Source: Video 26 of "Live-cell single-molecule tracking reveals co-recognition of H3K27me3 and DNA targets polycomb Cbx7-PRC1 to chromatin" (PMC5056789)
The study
The authors track single molecules of Polycomb Cbx proteins, which are subunits of the chromatin regulator PRC1, in the nuclei of living mouse embryonic stem cells. They compare normal and altered Cbx proteins, and wild-type and knockout cells, to study how these proteins interact with chromatin.

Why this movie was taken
It belongs to the residence time measurements and shows full-length Cbx7 in wild-type (PGK12.1) cells, the reference for the altered Cbx7 versions. Cbx7 is fused to HaloTag, expressed at a low basal level, and sparsely labelled with the dye JF549 (shown here in green), so spots are meant to be single labelled molecules. Inclined thin-sheet (HILO) illumination, one panel, one focal plane. Each exposure is 30 ms followed by 170 ms dark, so one frame every 0.2 s, from 0.0 to 49.8 s; the dark time is there to reduce bleaching of the dye. Scale bar 2 µm. No nuclear outline is drawn.

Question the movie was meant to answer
Do individual Cbx7 molecules stay in one place or move, and for how long does each spot remain visible?

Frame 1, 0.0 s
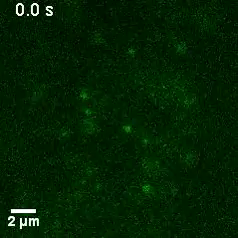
Cbx7 is the chromatin-reading subunit of PRC1, the Polycomb complex that helps keep developmental genes silent in embryonic stem cells. From other work, its chromodomain recognises H3K27me3, the histone mark written by PRC2, adjacent sequence contacts DNA, and its C-terminal Cbox joins it to RING1B and the rest of PRC1. A Cbx7 molecule should therefore alternate between diffusing through the nucleoplasm and pausing on chromatin, and the movie probes how long those pauses last. A freely diffusing nuclear protein would typically smear over several hundred nanometres in a 30 ms exposure and be elsewhere 0.2 s later, whereas a chromatin-bound one should stay sharp and return in the same place.

At the start, roughly ten Cbx7-HaloTag molecules are detectable, scattered over about 12 µm, roughly the span of a stem cell nucleus, although its edge is not marked. A few, including one near the centre and one below it, are compact and bright, so they are probably bound at this instant. Others are dim and diffuse, and may be moving or lying out of focus. Unlabelled Cbx7 is invisible, so this is only a sparse sample. One frame cannot establish binding, and later loss of a spot could mean unbinding, bleaching or leaving the focal plane.

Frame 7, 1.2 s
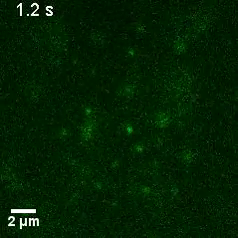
Cbx7 is showing both behaviours expected of a chromatin reader: some molecules hold their place while others wander between sites. The central molecule returns in every exposure through 1.2 s, shifting by only about 0.2 µm, within the range of localisation error plus local chromatin motion. This strengthens the earlier reading that it is bound. Spots above it and to its left also persist, so several pauses outlast a second. The bright molecule lower in the nucleus keeps its position too, but is clearly dimmer at 1.2 s; a slight shift out of focus or dye fluctuation could explain that as well as release.

Below the centre, a spot appears to approach the central molecule, coming within about 0.9 µm of it at 0.4 s, then lies about 1.8 µm from it, between the centre and the low molecule, from 0.6 s and stays near there. This intermediate molecule may be one Cbx7 searching, then engaging chromatin, although two different molecules could give the same sequence. Fainter, blurred spots come and go between exposures, as mobile or out-of-focus molecules would.

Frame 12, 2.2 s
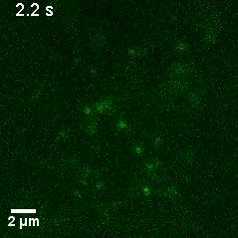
Cbx7 lets go of some sites within a second or two while holding others. The central molecule, which looked bound, keeps its place to within about 0.3 µm through 1.6 s. At 1.8 s a compact spot lies about 0.9 µm to one side, at 2.0 s none is clear there, and at 2.2 s one appears about 1.3 µm back from that spot, roughly 0.5 µm beyond the vacated site. Such jumps far exceed local chromatin motion, so it probably released and diffused between brief contacts, although bleaching and replacement by other molecules would look similar.

The intermediate molecule, settled since 0.6 s, does not move, extending its pause to about 1.6 s and favouring chromatin engagement over chance passage. The molecule lower in the nucleus brightens again at the same place, so its dimming at 1.2 s was not release. The small spot to the left also persists, while a blurred signal just below it sharpens around 1.4–1.6 s, then spreads and shifts, as expected if Cbx7 briefly slows before moving on.

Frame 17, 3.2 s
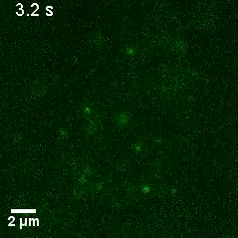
Cbx7 pauses now span a wide range, from one exposure to several seconds. The molecule low in the nucleus stays sharp at its site through 3.2 s, so its hold has probably lasted about 3 s, far too long for free diffusion. The small spot to the left, the intermediate molecule between the centre and the low one, and a spot near the top of the nucleus also return at nearly fixed positions for the full second, as chromatin-bound Cbx7 should; the intermediate pause now reaches about 2.6 s.

The spot that appeared beside the vacated central site at 2.2 s stays within about 0.1 µm until 2.6 s, then is blurred and lies about 0.3–0.4 µm away from 2.8 s. If it is the former central molecule, it made a second contact of about half a second and is now loosening its hold, though defocus or another molecule arriving could explain this. A broad haze toward the upper right brightens briefly at 2.4–2.6 s and quickly fades, probably mobile or out-of-focus Cbx7.

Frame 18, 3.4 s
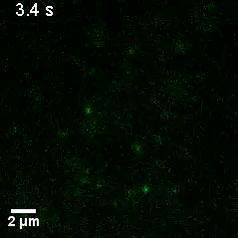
Cbx7 near the central site has probably moved off, while several other molecules stay engaged. The signal beside the vacated central site, already blurred and displaced since 2.8 s, has no clear counterpart at 3.4 s. This fits the earlier suggestion that it was loosening its hold before diffusing away, though bleaching or defocus remains possible.

The low molecule, the small spot to the left and the intermediate molecule all return within about 0.1 µm of their previous positions, so the low molecule's apparent pause now reaches about 3.4 s and the intermediate one's about 2.8 s. The molecule near the top keeps its site too, but much more faintly. Because the background drops across the whole field in this single exposure, its dimming, and the fading of the diffuse haze, cannot be read as Cbx7 leaving. The central loss is more convincing, since a similarly dim fixed spot beside the low molecule survives the same drop, but later exposures must confirm it.

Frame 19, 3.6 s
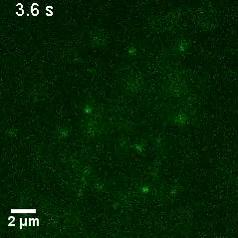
Cbx7 keeps its hold at several chromatin sites while other molecules remain mobile. The molecule near the top of the nucleus is clear again at the same site now that the field-wide background has recovered, so its fading at 3.4 s was not release. The low molecule and the small spot to the left also stay within about 0.1 µm, extending the low molecule's apparent pause to about 3.6 s. The intermediate molecule holds its place too, now for about 3 s.

The blurred signal beside the central site does not return despite the recovered background. This strengthens the case that it was truly lost, but cannot separate diffusion from bleaching or defocus. On the right side, a blurred signal nearly 1 µm across appears where none was clear at 3.4 s. It is probably a mobile or out-of-focus Cbx7 rather than a firmly bound one, and nothing links it to the lost molecule several micrometres away.

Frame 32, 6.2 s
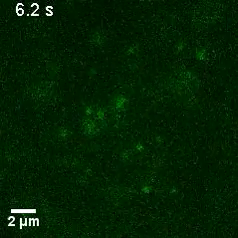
Cbx7 is keeping hold of several chromatin sites for many seconds while other molecules make brief visits around them. The low molecule, the small spot to the left and the intermediate molecule stay within about 0.1–0.2 µm of their sites, so the low molecule's apparent pause now exceeds 6 s and the intermediate one's 5 s. The low molecule's later dimming without displacement fits a small focal shift better than release, since unbinding or bleaching of a single dye should remove the signal abruptly.

A newcomer appears beside the left spot by 4.8 s and lingers about 1 µm from it to 6.2 s, but shifts by 0.2–0.6 µm between exposures, much more than the held molecules. It is probably moving locally, or making very brief contacts, rather than firmly bound. The blurred right-side signal fades by 4.4 s, and signals near the centre at 4.4 and 4.8 s do not last.

A broad signal just below the left spot keeps returning, so blur need not mean mobility, as some earlier readings implied; it may be bound Cbx7 out of focus. The bright central signal at 6.2 s is too new to classify.

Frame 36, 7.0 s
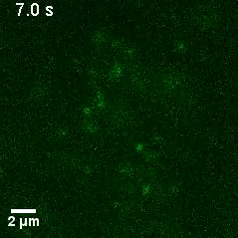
Some Cbx7 keeps its grip on chromatin while a neighbour tries one place after another. The newcomer beside the left spot leaves the area it had been moving in since 4.8 s. At 6.4 s its signal merges with the left spot, and from 6.6 to 7.0 s a compact spot lies about 0.9 µm from the earlier position, now shifting by no more than about 0.2 µm. This may be one molecule stopping on chromatin nearby, although another molecule arriving is equally possible.

The bright central signal at 6.2 s is not a stable pause: if it is one molecule, it takes steps of roughly 0.7–1.3 µm per exposure toward the top of the nucleus, fitting diffusion. A spot at the upper right disappears after 6.4 s.

The low molecule, the intermediate one and the left spot stay within about 0.2 µm, extending the low molecule's apparent pause to about 7 s. The broad signal below the left spot also persists, supporting the out-of-focus, bound reading.

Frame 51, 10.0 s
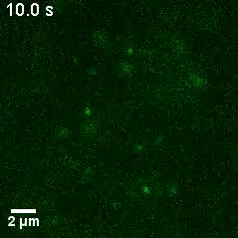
Cbx7 keeps a stable hold on several chromatin sites to 10 s while other molecules explore around them. The low molecule, the left spot and the one between the low molecule and the centre all return within about 0.1–0.2 µm, so the low molecule's apparent pause reaches about 10 s. The intermediate one dims late without moving, fitting defocus better than release. A compact spot near the top also holds its place for all 3 s.

The newcomer's new site was not a lasting one. Its signal moves around the left spot, which flares at 8.4 s, probably because the two overlap, and by 9.0 s no separate partner is resolved. It may have searched locally among Polycomb-rich chromatin sites before leaving or bleaching. A second spot about 1 µm from the intermediate molecule at 9.0 s is gone from that place by 9.6 s, another brief visit.

Blurred signals below the top spot shift by up to about 1 µm, as mobile Cbx7 would, whereas the broad one below the left spot stays put, again favouring bound and out of focus.

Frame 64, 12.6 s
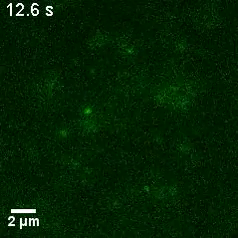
Cbx7 ends one long hold here and changes at another. The intermediate molecule, dim since about 9.2 s but fixed, is last seen at its site at 11.2 s and is absent from 11.4 s, so a pause that began at 0.6 s ends after about 10.6 s by unbinding, bleaching or defocus. A broader signal about 0.5 µm away at 12.2 s may be the same molecule after release, or another passing. A dimmer spot about 1.6 µm from that site, present since the start, stays in place, so the loss was local.

The low molecule stays bright and fixed through 11.8 s, then drops within about two exposures to roughly 40% of its brightness and remains near that level at 12.6 s without moving or broadening. Defocus fits poorly; loss of one of two labelled Cbx7 at the site, or a dimmer state of one dye, would look like this.

The left and top spots hold their sites throughout, the left one now for about 12 s. A signal farther to the lower left sharpens at nearly the same place by 12.2 s, consistent with bound Cbx7 coming into focus. The blurred signal below the top spot shifts by 0.3–1 µm between exposures and is gone by 11.2 s, while the right-side haze re-forms at different places, probably mobile Cbx7.

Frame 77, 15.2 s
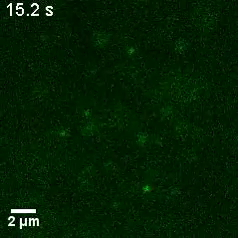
Cbx7 is holding on at most of its stable chromatin sites, but the intermediate molecule does not come back. Its site stays empty from 11.4 s until a brief signal nearby at 15.2 s; the compact spot seen in that region from 12.8 to 14.8 s is the dimmer neighbour about 1.6 µm away, which has kept its own place since the start. The end of that 10.6 s hold was therefore real, whether by unbinding, bleaching or loss of focus.

The low molecule stays dim but fixed through 14.8 s, then shines about twice as brightly at the same place at 15.2 s without a matching change in width. Dye fluctuation or a second Cbx7 binding the same site fits this better than a focal shift.

The top, left and lower-left molecules persist. The left one, bright at 15.0 s, drops to about half and shifts by about 0.2 µm at 15.2 s, too little yet to call release.

Elsewhere, Cbx7 explores: the right-side signal sharpens briefly at 13.4 s, then re-forms more than 1 µm away and nearly vanishes by 14.8 s. Blurred signals near the centre also change places between exposures, as diffusing molecules would.

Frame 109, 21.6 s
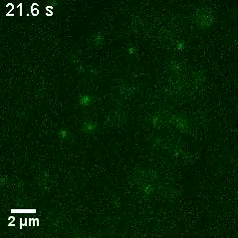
Cbx7 at the left site appears to release and walk away, just as the focal plane shifts through the nucleus. The left spot, held for about 15 s, dims at 15.2 s, broadens at 15.4 s, and from 15.6 s a spot of similar brightness lies about 1 µm away, then moves 0.6–0.8 µm per exposure to a place where it pauses at 16.0–16.4 s. This sequence favours unbinding over bleaching, though a second molecule arriving as the first bleached cannot be excluded.

From about 15.4 to 16.6 s the broad below-left, upper-left and upper-right signals all sharpen in place, confirming that they were fixed Cbx7 out of focus, while the low molecule and several dim fixed spots blur or fade. Such opposite, simultaneous changes mean an axial shift, so the low site's blur from about 16.4 s is largely defocus. The top and lower-left molecules also keep their sites.

Beside the below-left molecule, another spot holds from 17.2 to 18.6 s, about 1.4 s. A neighbour of the upper-right one stays from about 16.4 to 21.0 s, between 4 and 5 s. A bright spot about 1 µm from the empty left site at 21.6 s is probably a new visitor. Hazes around the centre and right keep re-forming elsewhere, probably mobile Cbx7.

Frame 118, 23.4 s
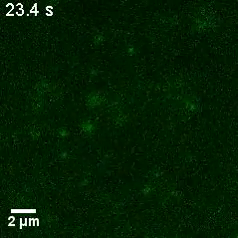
Cbx7 loses two more long holds while four others last. The upper-right molecule keeps its site through 22.2 s, dims at 22.4 s beside a second signal about 0.9 µm away, and has no clear counterpart from 22.8 s onward, after occupying that site since the start. The dim neighbour of the former intermediate site, also present since the start, disappears by 23.0 s. Since the top, upper-left, lower-left and below-left molecules stay within about 0.1–0.2 µm, these were local losses, through unbinding or bleaching more likely than a focal shift. The low site is also still occupied, but dim and blurred.

The visitor bright at 21.6 s left its place by 22.0 s, so its pause there was brief. A broad signal appears about 0.8 µm away at 22.4 s and stays nearby for a second; it could be the same molecule rebinding slightly out of focus, or another Cbx7.

Right of centre, blurred signals shift by about 0.7–1.4 µm between consecutive exposures, as expected of moving Cbx7. The haze beyond the upper-right site, by contrast, barely moves, so it may be fixed but out of focus.

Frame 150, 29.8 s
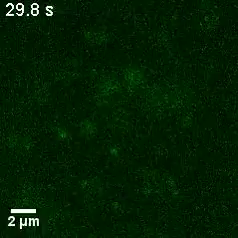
Cbx7 loses its longest continuous hold so far while fresh engagements start nearby. The top molecule, at its site since the first exposure, stays sharp through 28.0 s and is gone at 28.2 s, a hold of at least 28 s. Its loss within one exposure, with other fixed molecules unchanged, favours unbinding or bleaching over defocus. A bright spot about 1 µm away at 27.6 s and about 2 µm away at 28.0 s overlaps it in time, so that one, which lingers to 28.4 s and then wanders back, is a different Cbx7 and not the released molecule.

A newcomer appears above the centre at about 25.2 s and stays within about 0.3 µm through 28.8 s, broadening as it goes. It probably bound chromatin for at least 3 s while drifting out of focus. Other visits are shorter: a bright spot about 1 µm from the lower-left molecule lasts from 25.2 to about 26.2 s.

The lower-left, below-left and upper-left molecules persist. The low site, sharp at 27.6 s, fades and blurs by 29.8 s while the lower-left one does not, so a field-wide focal shift is not enough; dye fluctuation or exchange is possible. On the right, blurred signals change places, probably mobile Cbx7. The compact spot below the centre at 29.8 s is too new to classify.

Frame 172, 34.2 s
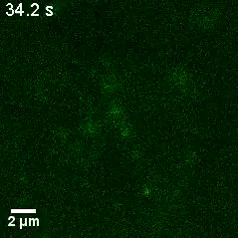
Cbx7 keeps a firm hold at a few sites while most of its other contacts last only a moment. The low site, faint at 30.2 s, brightens about threefold in a single exposure at 30.4 s, then stays within about 0.2 µm through 34.2 s. Other fixed molecules do not change at that moment, so this fits recovery of a dye or a second Cbx7 arriving at the site better than refocusing. The below-left molecule persists but is broad. The upper-left one fades in place and is gone by about 33 s, and the lower-left one dims over several seconds without moving and is barely detectable at 34.2 s; gradual loss of both fits a slow focal drift better than abrupt unbinding or bleaching.

The compact spot below the centre at 29.8 s is gone by 30.6 s, so it left no evidence of a long pause. On the right, bright signals at 32.8, 33.2, 33.4 and 34.0 s lie up to several micrometres apart, as expected of Cbx7 molecules passing through rather than one pausing.

Above the centre, blurred signals keep changing shape and place, probably mobile Cbx7. One sharpens near the centre at 33.4 s and stays within about 0.6 µm through 34.2 s, possibly a new, loose engagement.

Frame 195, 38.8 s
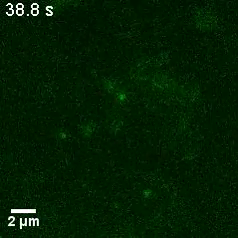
Cbx7 starts a new, fairly firm engagement above the centre while its longest holds continue. The signal near the centre at 34.2 s, suggested as a possible engagement, brightens nearby at 35.0 s; from 35.2 s a spot lies about 0.6–0.7 µm away and stays there until 36.0 s, moves again at 36.2 s, and from 36.4 s a compact spot lies roughly 0.9 µm farther on and stays within about 0.1 µm through 38.8 s, blurring only briefly at 37.2 s. These short steps in consecutive exposures suggest one Cbx7 stopping twice before holding for more than 2 s, though a second molecule arriving is possible.

The lower-left molecule, nearly lost at 34.2 s, sharpens again at the same site, supporting defocus over unbinding or bleaching. The below-left and low sites also stay occupied, the latter past 38 s, although exchange between molecules remains possible there.

A compact spot below the centre at 35.0 s is gone by 35.8 s, a brief visit. On the right, hazes stretch and re-form elsewhere, probably mobile Cbx7.

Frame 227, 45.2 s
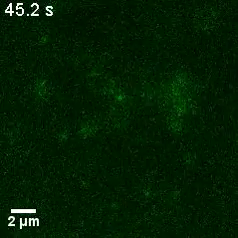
Cbx7 turns the engagement above the centre into a long one while other molecules make brief contacts. The compact spot there stays within about 0.2 µm of its site through 45.2 s, so this hold has probably lasted nearly 9 s. The lower-left, below-left and low sites remain occupied, but are weak or blurred by 45.2 s. A dim, often blurred signal toward the lower right also keeps its place for about 6 s, sharpening around 41–42 s, as bound Cbx7 near the focal limit would.

Between these sites, a bright spot at 41.0 s is gone from its place by 42.0 s, and one below the centre at 42.0 s is also brief. Another at 43.0 s lies about 0.3 µm away and broader at 44.2 s, then is lost by 45.2 s, so that contact lasted a second or two, unless it bleached or left focus. The haze on the right at 45.2 s spans nearly 5 µm, too far for one molecule's typical diffusion in 30 ms; it is probably several mobile or out-of-focus Cbx7 molecules.

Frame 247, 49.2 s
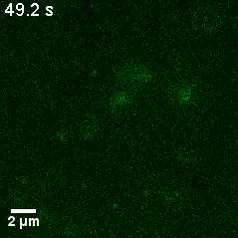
Cbx7 keeps its long engagement above the centre while most molecules around it make only brief contacts. That molecule stays within about 0.2 µm of its site through 49.2 s, so the hold begun by 36.4 s has probably lasted nearly 13 s. It broadens without moving as its peak falls, fitting slow defocus of bound Cbx7 rather than release. The lower-left and low sites are also still occupied; the low one is bright at 48.6 s and barely detectable at 49.2 s. Most other dim fixed spots keep their brightness then, so a shared focal shift is a poor explanation, but unbinding, bleaching and dye fluctuation remain possible. The faint spot up and left of the long-held one has recurred at nearly the same place since the start of the movie, as have a few other dim ones, so they are either exceptionally stable Cbx7, exchanging molecules at one site, or dye fixed elsewhere.

On the lower right, a spot at 47.2 s brightens about 0.4 µm away at 47.8 s and is gone by 48.6 s, a visit of a second or so.

The extended right-side haze disperses by 45.8 s. A smaller blur there at 48.6 s lies about 0.6 µm away at 49.2 s, probably mobile Cbx7.

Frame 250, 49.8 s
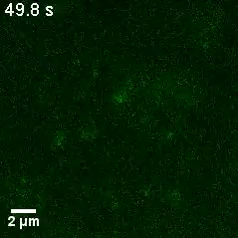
Cbx7 ends the movie as it began, with some molecules anchored to chromatin while others roam. The long-held molecule above the centre stays within about 0.3 µm of its site, so its apparent hold is over 13 s and still unfinished. The lower-left site is still occupied, though its signal is broad and displaced by about 0.6 µm at 49.8 s, and the faint spot up and left of the long-held one keeps its place. Low in the nucleus, only weak signals recur, so the dimming at 49.2 s remains unexplained.

By contrast, the broad haze above the long-held molecule is gone by 49.4 s. The right-side signal spreads, stretches over nearly 5 µm at 49.6 s and largely disperses by 49.8 s, probably several mobile or out-of-focus Cbx7 molecules.

Overall, apparent pauses ran from under a second to at least 28 s, and a few sites stayed occupied throughout. Bleaching and defocus can shorten them, while exchange at a site can lengthen them, so spot lifetimes are not direct residence times.

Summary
Cbx7 recruits PRC1 to chromatin: from other work, its chromodomain reads H3K27me3, an adjacent motif binds DNA (PMC5621756) and its Cbox binds RING1B, so it should alternate between searching and holding. Both behaviours appear here. From 0.0 s, compact molecules held sites while blurred ones changed place between exposures. The intermediate molecule arrived at 0.6 s and was gone after 11.2 s, about 10.6 s. The left one stayed from 0.0 to about 15 s, then a spot of similar brightness stepped away from it in consecutive exposures, suggesting release. The upper-right one was lost by 22.8 s and the top one, present from 0.0 s, within one exposure after 28.0 s. A new engagement above the centre, established by 36.4 s, was still present at 49.8 s. Other molecules paused for less than a second to about five seconds. An axial shift at about 15.4–16.6 s sharpened some fixed molecules and blurred others, so much of the blurring in place is defocus. The low, lower-left and several dim sites were occupied for nearly the whole movie. Detected compact spots fell by almost half, through bleaching, defocus or unbinding.

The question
Cbx7 does both. Some molecules stay within about 0.2 µm for many exposures, as chromatin-bound protein should, while others shift by 0.5–1.4 µm or vanish between exposures. Spots remain visible from one exposure to at least 28 s. The clearest cases are the intermediate molecule (0.6–11.2 s, both ends seen), the left spot (0.0 to about 15 s), the top one (0.0–28.0 s) and the one above the centre (36.4–49.8 s, unfinished). The frames at 0.0, 3.6 and 12.6 s show persistent sites; 22.4–23.4 s shows loss and motion. By one simple count, 11 sites here stayed occupied for 20 s or more and 6 for 45 s or more, against 0–3 and none in one companion movie each of the chromodomain alone, F11A, the chromodomain deletion and the deletion lacking both DNA- and histone-binding motifs; labelling density was not matched. The movie answers the stay-or-move part clearly and the duration part only partly: bleaching, defocus, exchange and the movie's start and end all distort lifetimes, and one cell gives no population value. In other work on CBX7 in these cells, about 18% was bound, half of the bound events were stable, and bleaching limited the estimate of stable times too (PMC7873255).

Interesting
1. Nearly permanent sites. The low and lower-left sites and at least four dim spots carry signal throughout, and the low site changes brightness abruptly in place (11.8–12.2, 15.2 and 30.4 s) when its neighbours do not. They could be Polycomb-rich foci where molecules come and go, single very stable bindings with fluctuating dyes, or, for the dim ones, dye fixed outside chromatin. High confidence in the recurrence, low in the cause. Test: two-colour HaloTag labelling with a Polycomb-body marker, unlabelled-protein controls, and the same analysis in H3K27me3-deficient cells.

2. Stepwise release and rebinding. Cbx7 may leave a site and stop again 0.6–2 µm away, as from the left site at 15.2–16.4 s and above the centre at 35.0–36.4 s. This could mean local search among neighbouring targets. Low to moderate confidence, because identities are not tracked. Test: sparser labelling, faster three-dimensional tracking, and comparison with simulated random encounters.

3. Shared movement. Besides the axial shift at about 15.4–16.6 s, most fixed sites drift by about 0.1–0.35 µm in a similar direction over the movie. Nuclear movement or stage drift could explain both. High confidence in the focal shift, moderate in the lateral one. Test: co-imaging labelled chromatin with fixed fiducial beads.

